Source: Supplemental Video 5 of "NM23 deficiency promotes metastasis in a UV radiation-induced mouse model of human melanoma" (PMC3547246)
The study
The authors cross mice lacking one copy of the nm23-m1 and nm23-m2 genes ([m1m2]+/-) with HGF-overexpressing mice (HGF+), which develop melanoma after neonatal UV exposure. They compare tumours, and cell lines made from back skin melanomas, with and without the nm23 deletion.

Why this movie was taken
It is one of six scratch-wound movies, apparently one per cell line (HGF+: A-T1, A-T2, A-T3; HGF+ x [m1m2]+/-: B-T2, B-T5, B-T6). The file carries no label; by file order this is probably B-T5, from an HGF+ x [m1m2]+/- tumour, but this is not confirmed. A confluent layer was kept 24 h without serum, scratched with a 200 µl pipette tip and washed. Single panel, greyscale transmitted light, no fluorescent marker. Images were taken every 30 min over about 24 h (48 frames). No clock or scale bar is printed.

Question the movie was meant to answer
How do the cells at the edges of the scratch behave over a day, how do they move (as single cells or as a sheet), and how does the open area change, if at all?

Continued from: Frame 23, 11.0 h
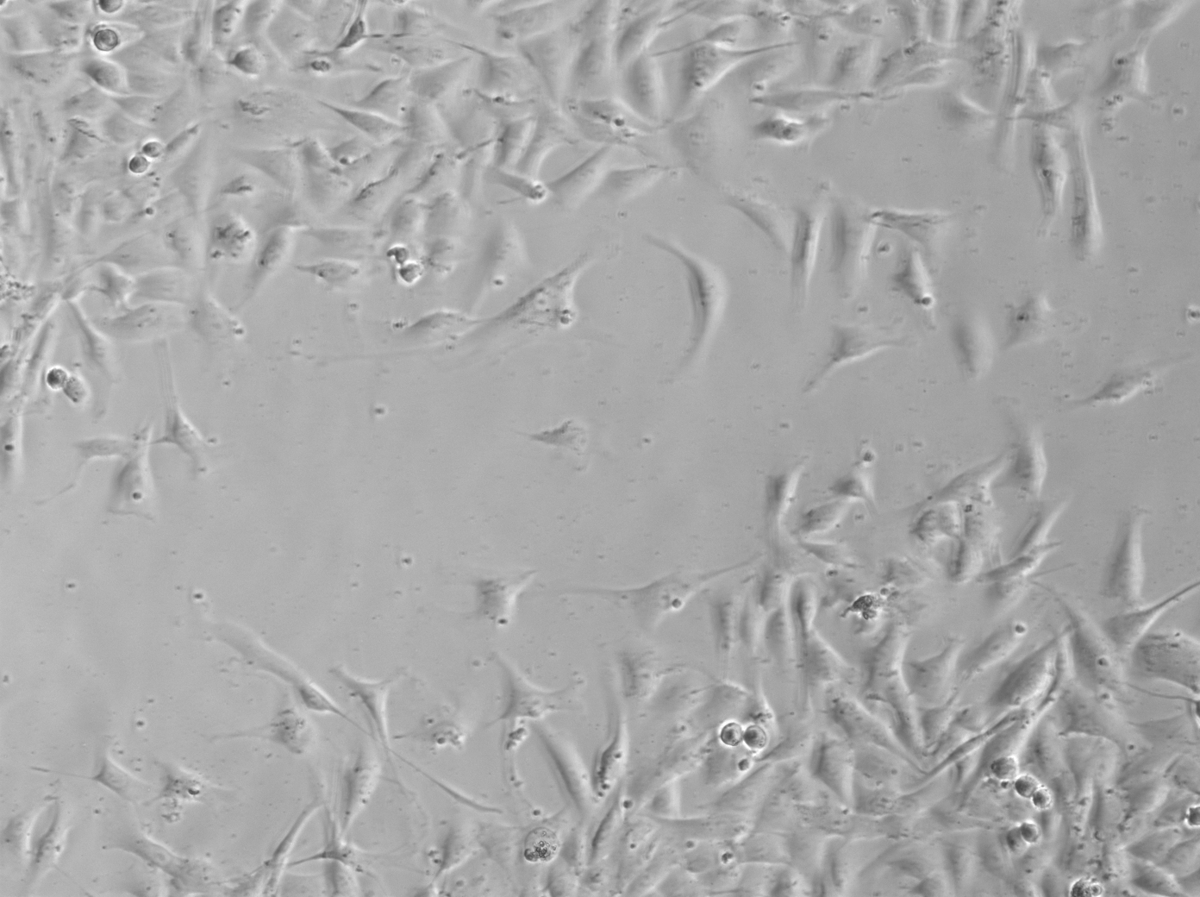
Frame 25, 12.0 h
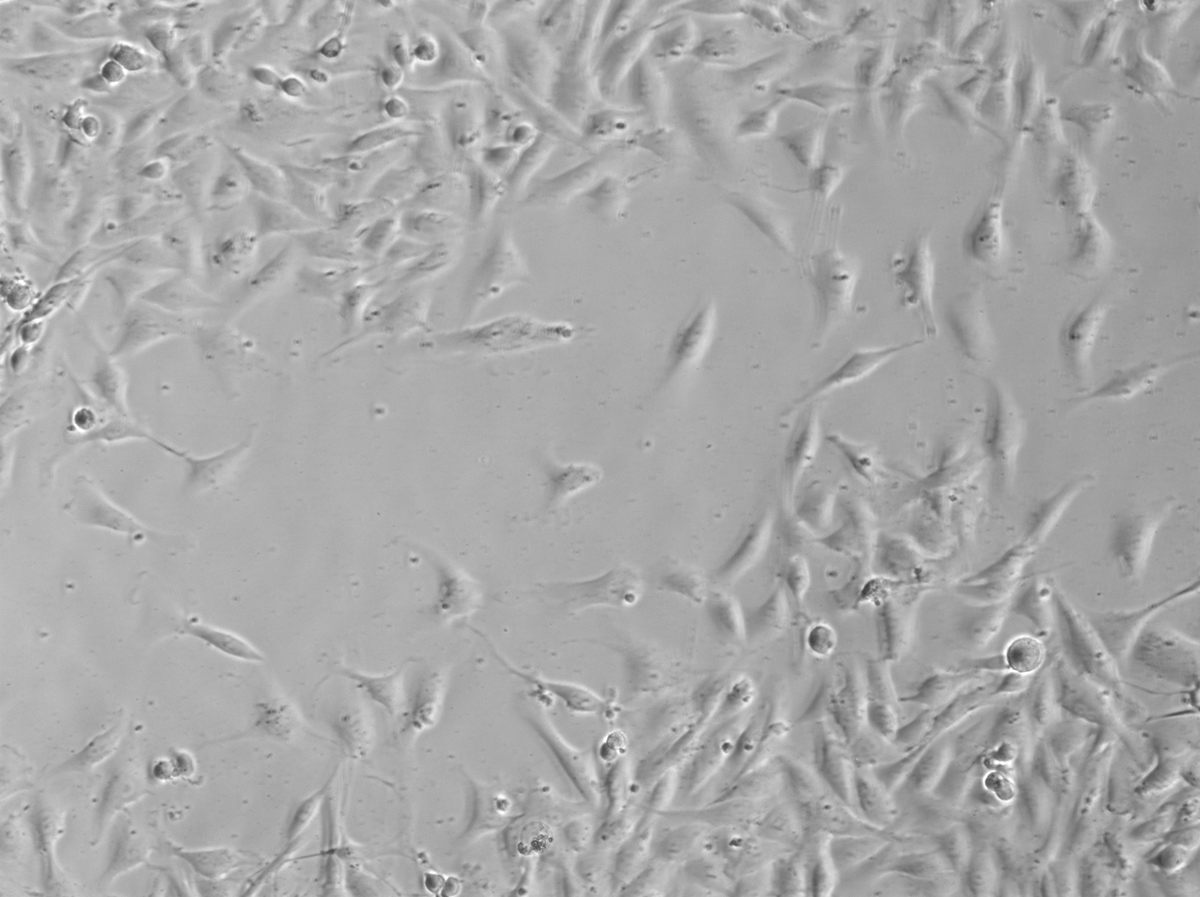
Two things dominate this hour: leaders release their rears, and mitoses burst through the upper layer. The long lower leader finally freed its tail and shortened into a compact spindle, its front losing its spread form with little net advance. This supports the earlier idea that slow rear detachment was holding it back; RhoA-driven contraction and adhesion turnover probably pulled the tail in. The granular upper leader likewise drew in its long process, and the neighbouring crescent-shaped cell also became a compact spindle.

Behind the upper margin, several cells had rounded by 11.5 h, and most are touching pairs now. A lower front cell followed the same course, while a large spread cell inside the lower layer contracted into an unusually big sphere, perhaps a polyploid cell entering mitosis.

Other upper cells crawl outward, one trailing parallel retraction fibres. Where the margins are nearest, an elongated cell now almost bridges them; elsewhere the gap stays wide.

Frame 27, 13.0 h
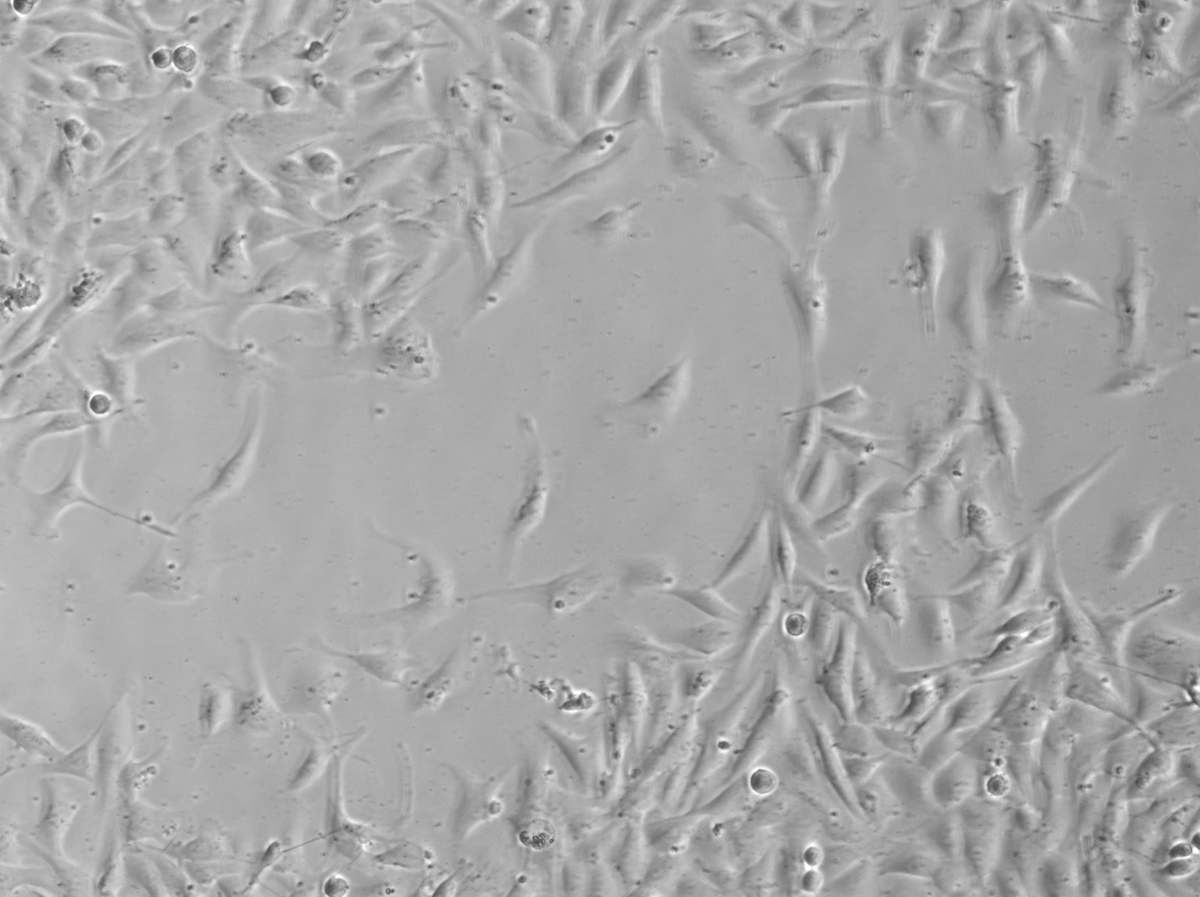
The melanoma cells from the two margins are now meeting, which divides the gap while leaving it wide elsewhere. Where the margins are nearest, an upper cell stretches a long process down to the lower cells, and a second nearly joins farther along. The earlier bridging cell instead draws in its ends and becomes compact, so contact comes from individual protrusions, not a joined sheet. Direction still varies: a compact cell in mid-gap lengthens, a lower leader spreads and moves outward, but a granular elongated cell withdraws to the upper margin, probably after its outward protrusion collapsed.

The unusually big sphere was mitotic: it showed at least two large bodies by 12.5 h, and they are now respreading. A nearby round cell became two knobbly, linked bodies at 12.5 h, and one small sphere stands there now. Blebbing daughters, one already flattened, would fit this at least as well as apoptosis. A spindle-shaped leader was a sphere at 12.5 h and is knobbly now; because similar shapes resolved into daughters before, its fate remains open.

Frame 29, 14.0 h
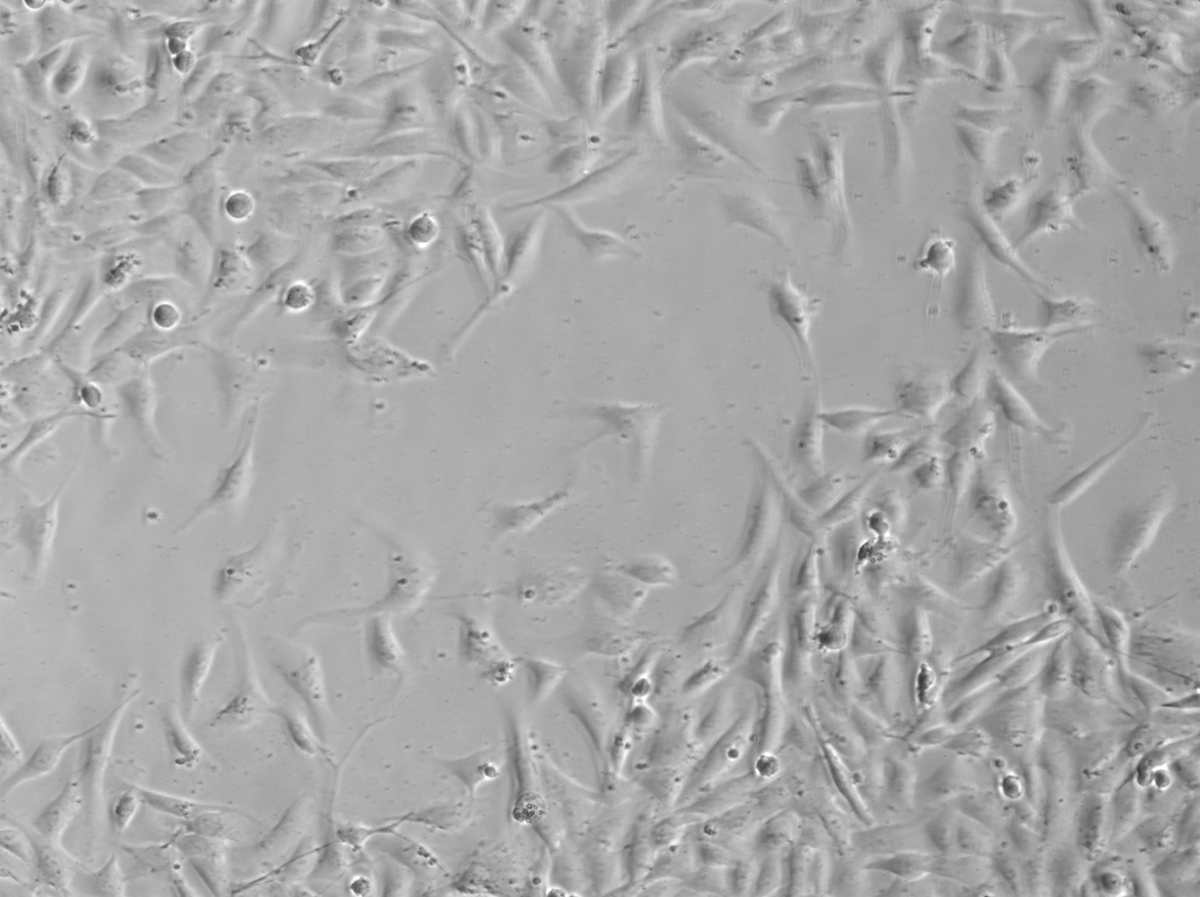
The layer behind the upper margin sends another wave of cells into mitosis while the front cells re-aim. Four cells there rounded into smooth spheres between 13.5 and 14 h. If serum returned with the wash, starvation may have partly synchronised them, though chance clustering is possible. An elongated upper cell in the narrow gap also rounded, still tethered by retraction fibres. At the lower margin, a cell round at 13.5 h is now a touching pair. The small sphere and the knobbly leader there at 13 h had both flattened by 13.5 h, which favours daughters respreading over death.

The compact mid-gap cell turned by competition between fronts: it was Y-shaped at 13.5 h, then lay obliquely with one main axis, probably because one Rac-driven protrusion outlasted the other. The triangular cell nearby likewise sent out prongs in new directions. An upper leader withdrew its long process within half an hour.

The first bridge persists as a thin process, and the second group of upper cells now appears to touch the lower cells. The far, wide stretch remains open.

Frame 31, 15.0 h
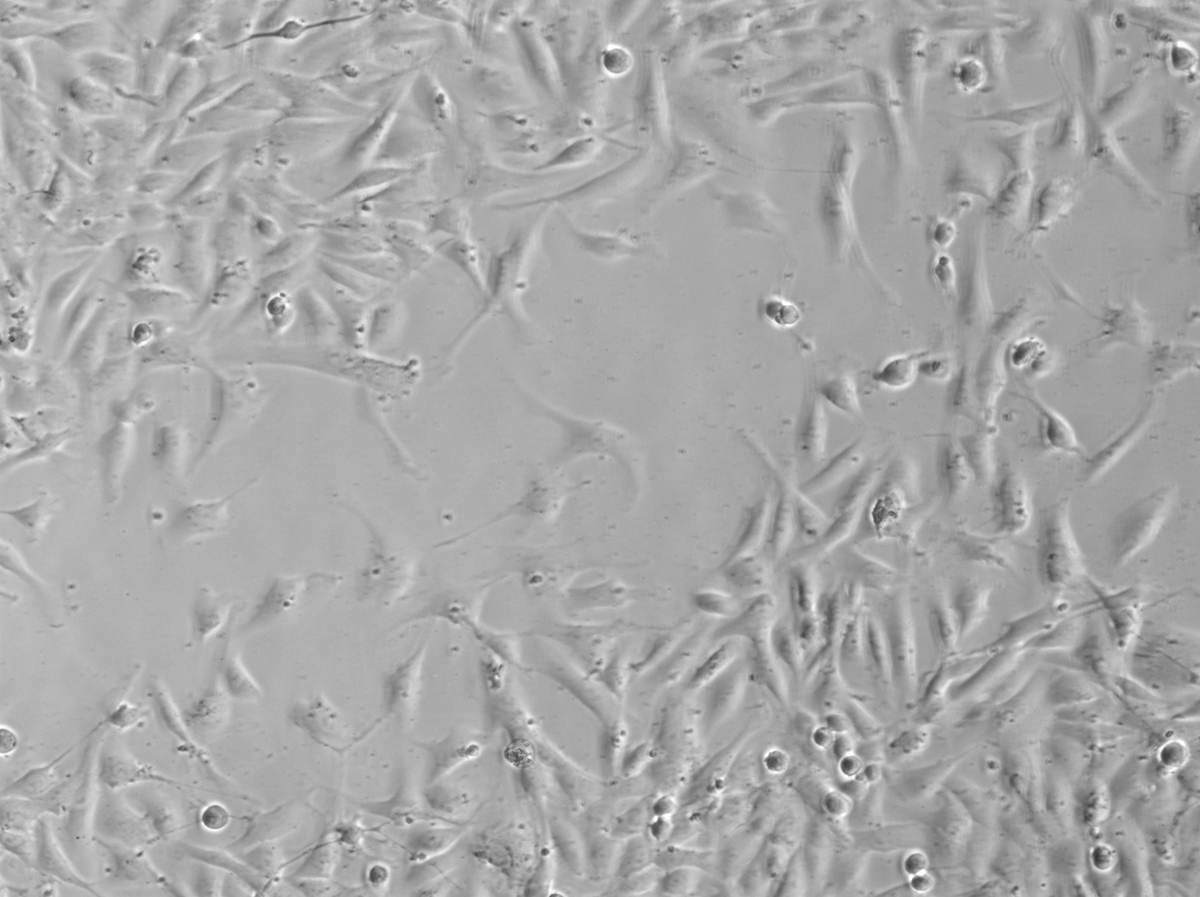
Mitosis now competes directly with closure: the upper cell that formed the first bridge to the lower side lost its bridging shape by rounding up at 14.5 h, and is a touching pair by 15 h. Mitotic rounding dismantles most focal adhesions and stiffens the actomyosin cortex, so a contact held by one protrusion can be lost within half an hour. The neighbouring tethered cell was a pair by 14.5 h, and its daughters are moving apart.

The four upper spheres have mostly split or begun respreading, confirming that wave as mitotic. Five round cells appeared together behind the lower margin by 14.5 h, some paired and probably daughters, while fresh spheres arise on both sides. This widespread timing fits partial synchrony without proving it.

Meanwhile, the triangular mid-gap cell spreads a crescent-shaped front and its neighbour trails a long, thin process. On the wide side, solitary upper cells move farther outward, so the open space narrows but persists.

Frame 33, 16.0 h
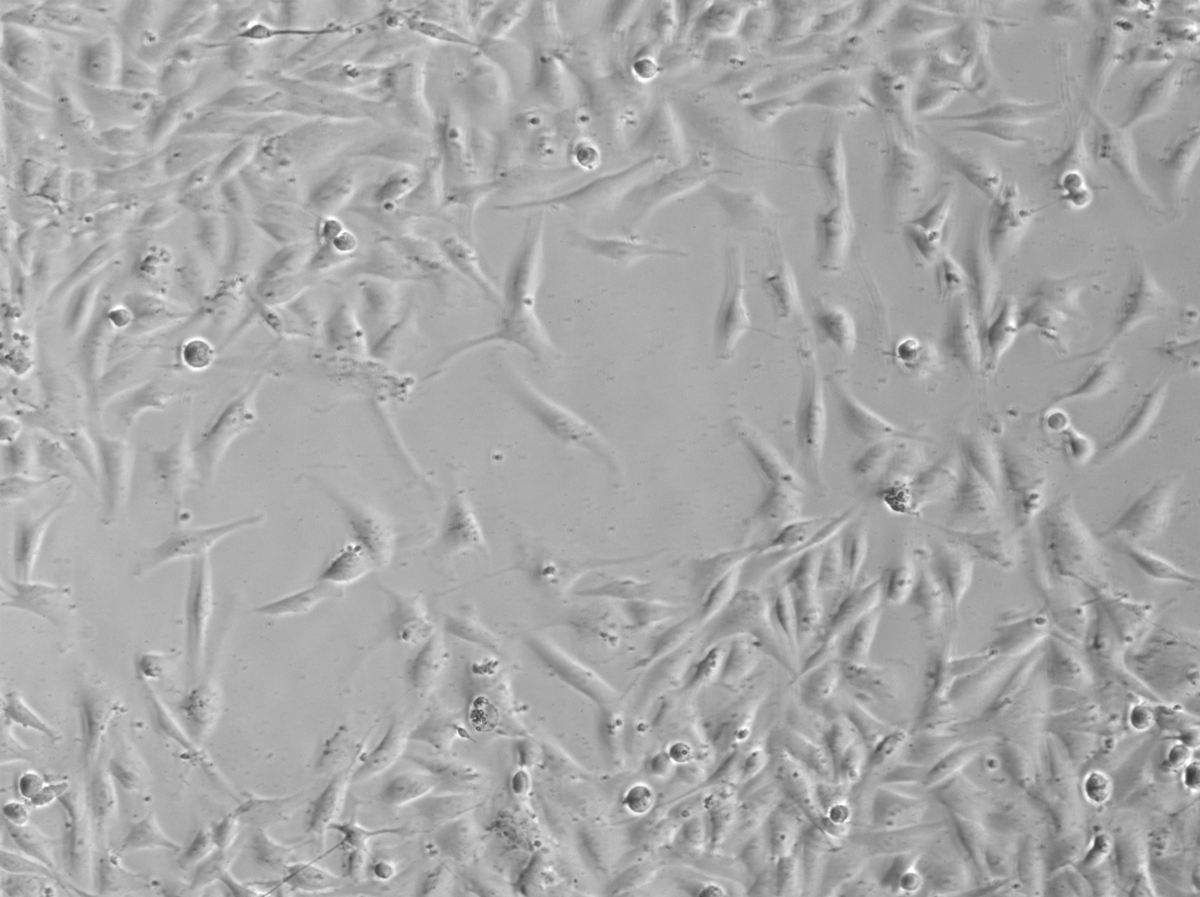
The newly divided cells are returning to migration and helping to rebuild links across the wound. The daughters of the first bridging cell showed uneven outlines at 15.5 h, probably blebs as the cortex relaxed, then became two separate spindles by 16 h, so mitosis replaced one bridge cell with two. A spindle beside the narrow part rounded by 15.5 h and is now a pair, one daughter already respreading. The five round cells behind the lower margin have largely flattened, which supports division over mass death.

The solitary cells keep repolarising. The crescent-shaped mid-gap cell became a narrow spindle, losing its broad front, and its neighbour moved in the direction of its long process. That process was therefore not a lasting tail as I read it at 15 h: polarity reversed, or it guided the advance.

In the wide stretch, a lower cell elongated and now appears to touch an upper leader, the first link there, though open space remains on both sides.

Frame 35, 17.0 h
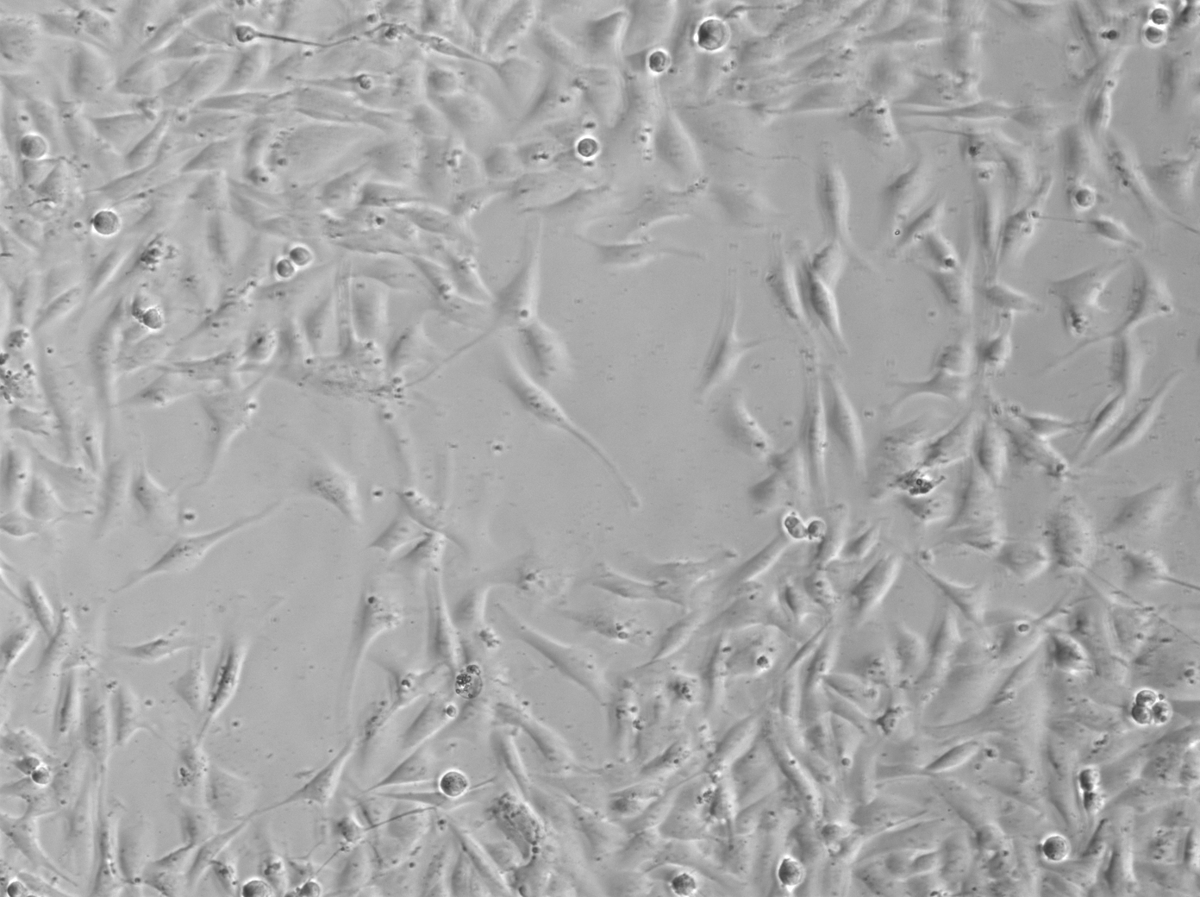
The melanoma cells are now making and breaking links across the wound, showing that contact alone does not close it. The lower cell that touched an upper leader in the wide stretch separated from it by 16.5 h: it drew back while the leader lengthened and turned obliquely. This would fit contact inhibition of locomotion, though weak adhesion alone could explain it. Nearer the centre, another upper process and several lower cells have come together into a loose column spanning the gap, leaving open pockets on either side. A long diagonal mid-gap cell extends further into the larger pocket, and an upper leader advances with its rear drawn into a thin tail.

Mitosis continues alongside. A lower front cell at the narrow part rounded by 16.5 h and is a touching pair now, while nearby daughters respread within half an hour to an hour. Upper-layer cells also rounded and split, so division keeps replenishing this individually moving population.

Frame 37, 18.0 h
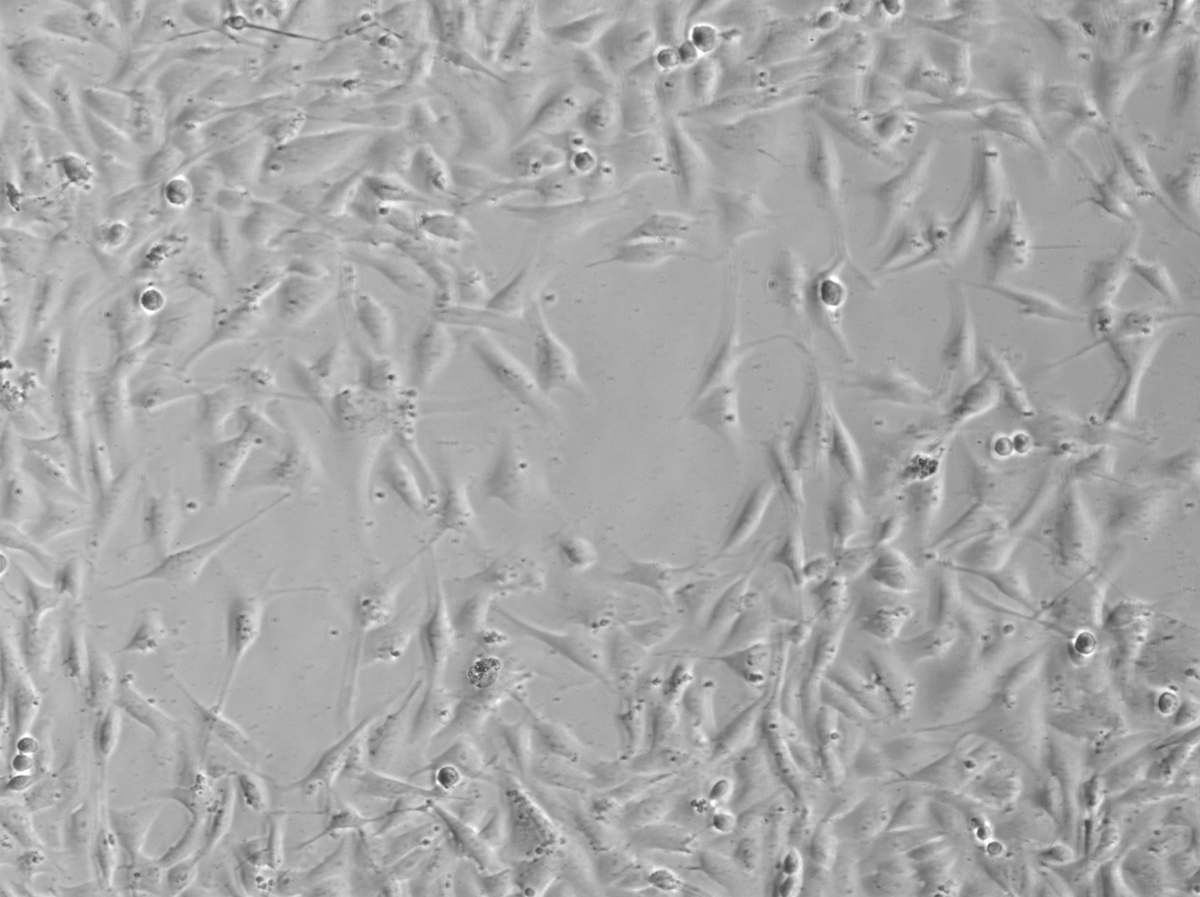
The melanoma cells keep filling the gap by partial, reversible advances, and the open space survives as separate pockets. The long diagonal cell shortened steadily back toward its upper neighbour over the hour, so its extension was an exploratory protrusion, probably lost when its front adhesions failed and the cell contracted. Meanwhile a cell from the loose central column spread into the same pocket, and upper cells crowding beside it thickened that bridge. In the wide stretch, a lower cell crawled outward with a broad, branched front and a long tail, again suggesting slow rear release; the long oblique leader ahead of it barely moved.

Mitosis keeps cycling through the bridges. The pair at the narrow part had flattened into elongated daughters by 17.5 h, while a nearby cell became a sphere then and a touching pair by 18 h. An upper leader also rounded, still tethered. Two other round cells, one on each side, are still round at 18 h. The upper one was a larger sphere at 16.5 h and lobed at 17 h, and the lower one shrank between 17 and 17.5 h, so each may be one daughter slow to flatten beside a sister that has already spread; delayed mitosis or death is still possible.

